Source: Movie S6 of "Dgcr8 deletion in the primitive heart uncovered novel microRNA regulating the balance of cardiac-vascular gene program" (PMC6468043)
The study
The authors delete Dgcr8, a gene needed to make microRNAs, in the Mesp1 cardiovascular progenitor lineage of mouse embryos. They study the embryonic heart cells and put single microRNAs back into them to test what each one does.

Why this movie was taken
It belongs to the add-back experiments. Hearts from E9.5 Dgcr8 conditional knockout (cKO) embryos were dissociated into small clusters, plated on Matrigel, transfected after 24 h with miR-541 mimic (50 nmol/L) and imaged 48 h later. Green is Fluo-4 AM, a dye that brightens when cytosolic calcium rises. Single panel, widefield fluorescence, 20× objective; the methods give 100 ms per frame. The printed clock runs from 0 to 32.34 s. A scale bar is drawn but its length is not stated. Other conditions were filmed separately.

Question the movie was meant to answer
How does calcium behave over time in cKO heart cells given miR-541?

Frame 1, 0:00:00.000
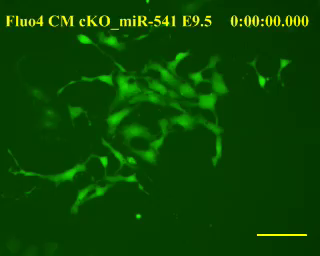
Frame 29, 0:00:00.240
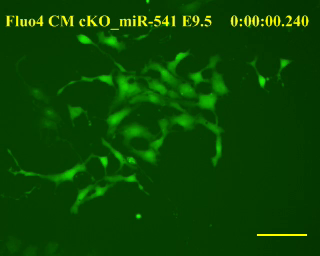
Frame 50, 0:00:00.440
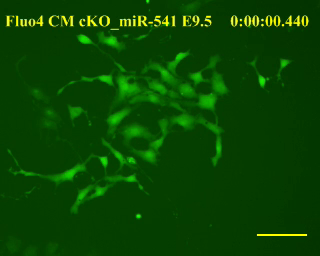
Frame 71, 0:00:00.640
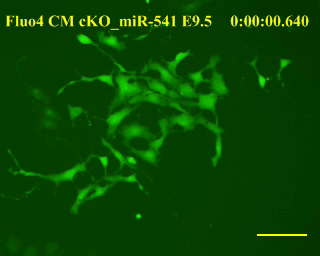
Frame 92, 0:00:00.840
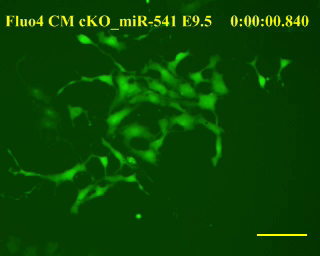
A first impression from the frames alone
The cKO core given miR-541 fires faster than the wild-type companion cluster, with smaller transients, so rate and transient size may be rescued separately. About 36 shared Fluo-4 rises occur in 32.34 s (seen), roughly every 0.9 s, each only about 20 to 40% above the low in the most responsive cells. The summary gives about 2.6 s with large transients for the companion wild-type cluster and 6 to 19 s for untreated cKO. If that holds across clusters, the microRNA would not simply restore wild-type calcium handling. It would push the rate past wild type without the wild-type size. Inference: miR-541 may act mainly on pacemaker currents or calcium clearance, or the fast rate may itself limit store refilling. One cluster per condition, cluster size, cell composition (more pacemaker-like cells), temperature and display settings are strong alternatives.

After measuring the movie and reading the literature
Fast, small calcium beats after miR-541: already reported
In one filmed field of mutant embryonic heart cells given one microRNA, calcium beats are faster but smaller than in the filmed normal cells, and the paper itself already says and plots this.

Heart cells that lack microRNAs cycle calcium slowly. The finding says miR-541 pushes the rate past normal while transients stay small. Whether rate and size are set separately needs all groups paced at one rate, and these movies cannot give that. They can test the observation, and it holds for one field per condition. The core makes 36 rises in 32.3 s, and 35 of 35 intervals are shorter than any wild-type interval. After background correction 36 of 36 beats are smaller than any beat in the wild-type, mutant or miR-1 movies (0.28 against 2.50, 1.89 and 0.49). In the core, 61 of 61 tiles move together, and 82 of 87 in the field. Debris does not follow, and pictures change only with the clock.

The decay needs care. Calcium seems to fall faster than in wild type (0.48 against 1.38 s to 10%), but the next beat cuts the fall short. In one common 0.62 s window miR-541 loses 16% of its signal in 0.3 s, mutant cells 5% and wild type 28%. So removal looks better than in mutant cells, but not better than normal. The same limit might affect the plotted decay time in Fig. 5C; I could not test that.

A short cycle could itself shrink the beats: a wild-type waveform cut at this time keeps 0.89 of its 2.50. That is still well above 0.28, and longer pauses do not bring larger beats (rho -0.27, p 0.12, n 35). Rate limitation is therefore a partial, untested account. Spread cells, transfection, dye or display may add to it, since both transfected movies are flat and dim in swing, and the wild-type and mutant movies come from another series. Also, untreated mutant cells do not have small transients, so there was little size to rescue.

The paper already reports the result: higher frequency, shorter decay, 'but the amplitude of the calcium transient was decreased'. Fig. 5B shows it beside the negative-control mimic, which the first reader had asked for. Figs 6 and S4 show contraction genes rising, without a calcium mechanism. One mismatch remains: the miR-1 movie has 4 rises in 33.5 s, but its plotted trace has about 11 in 30 s. The routes proposed are standard ones: pacemaker current and store uptake both set rate (PMC4760437), and rate changes relaxation (PMC2688131). The finding is real in this field, already in the source paper, and of low further interest.

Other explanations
1) Pacemaker-current effect with rate-limited swings (about 0.2, untested): fits the rate; Scn5a is up, but no current or blocker data. Rate itself can speed relaxation (PMC2688131).
2) Cell composition, spreading, day of culture, transfection, dye or display as main cause of the small size in this movie (about 0.3): FOR, WT and cKO companion movies are from the Fig. 1 series, not the transfection series; 2 of 2 transfected movies have flat spread cells and small swings (0.28, 0.49). AGAINST, in Fig. 5B 3 of 3 other day-3 traces peak near 2.2-2.5 and only miR-541 is small. The miR-1 movie and its plotted trace disagree, which weakens both sides.
3) One unusual fast cluster: FOR, one field. AGAINST, one visually separate pair at far right (1 pair) cycles at about 1.15 then 0.75 Hz, weakly tied to the core (r 0.28-0.34, then about -0.15); its 0.75 Hz is still quicker than WT, but an unseen link is possible.
4) Lamp, motion or repeated frames (under 0.02): excluded for the rhythm by debris and clock tests.
Chances in rivals 1-2 and the main explanation concern the cause of the small size; the remainder is unassigned.

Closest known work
Nearest: PMC6468043 (source, opened): same condition, same statement on frequency, decay and amplitude. Left as new: nothing in the observation; only the untested idea of separable mechanisms and the caution on decay.
PMC4760437 (opened): If and SR calcium uptake both set beating rate in mouse atrial preparations; same candidate mechanisms, no microRNA, not embryonic.
PMC2688131 (opened): higher rate speeds relaxation; adult rat; shows why rate must be fixed.
PMC8369661 (opened): miR-222 mimic in neonatal cardiomyocytes removes isoprenaline effects on transient and rate; other microRNA, other direction.
Searches on miR-541 with calcium or heart showed no other miR-541 calcium paper; open-access titles and abstracts only.

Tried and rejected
Faster clearance than WT, as I first read from the decay to 10%: withdrawn, since a common 0.62 s window gives t50 0.24 vs 0.23 s and a smaller fractional fall than WT. Beat size set by preceding interval: no support, low power. Lamp flicker and repeated frames: rejected. Saturation: none in ROI. Small size due only to silent cells: rejected; 61 of 61 core tiles follow. Second WT patch: cycles slowly but is close to saturation (peak 247) and automatic peaks include bumps, so not counted. 5 of 87 tiles do not follow the core and were not studied as a group. Script errors ended checks early; missing parts rerun in checks.

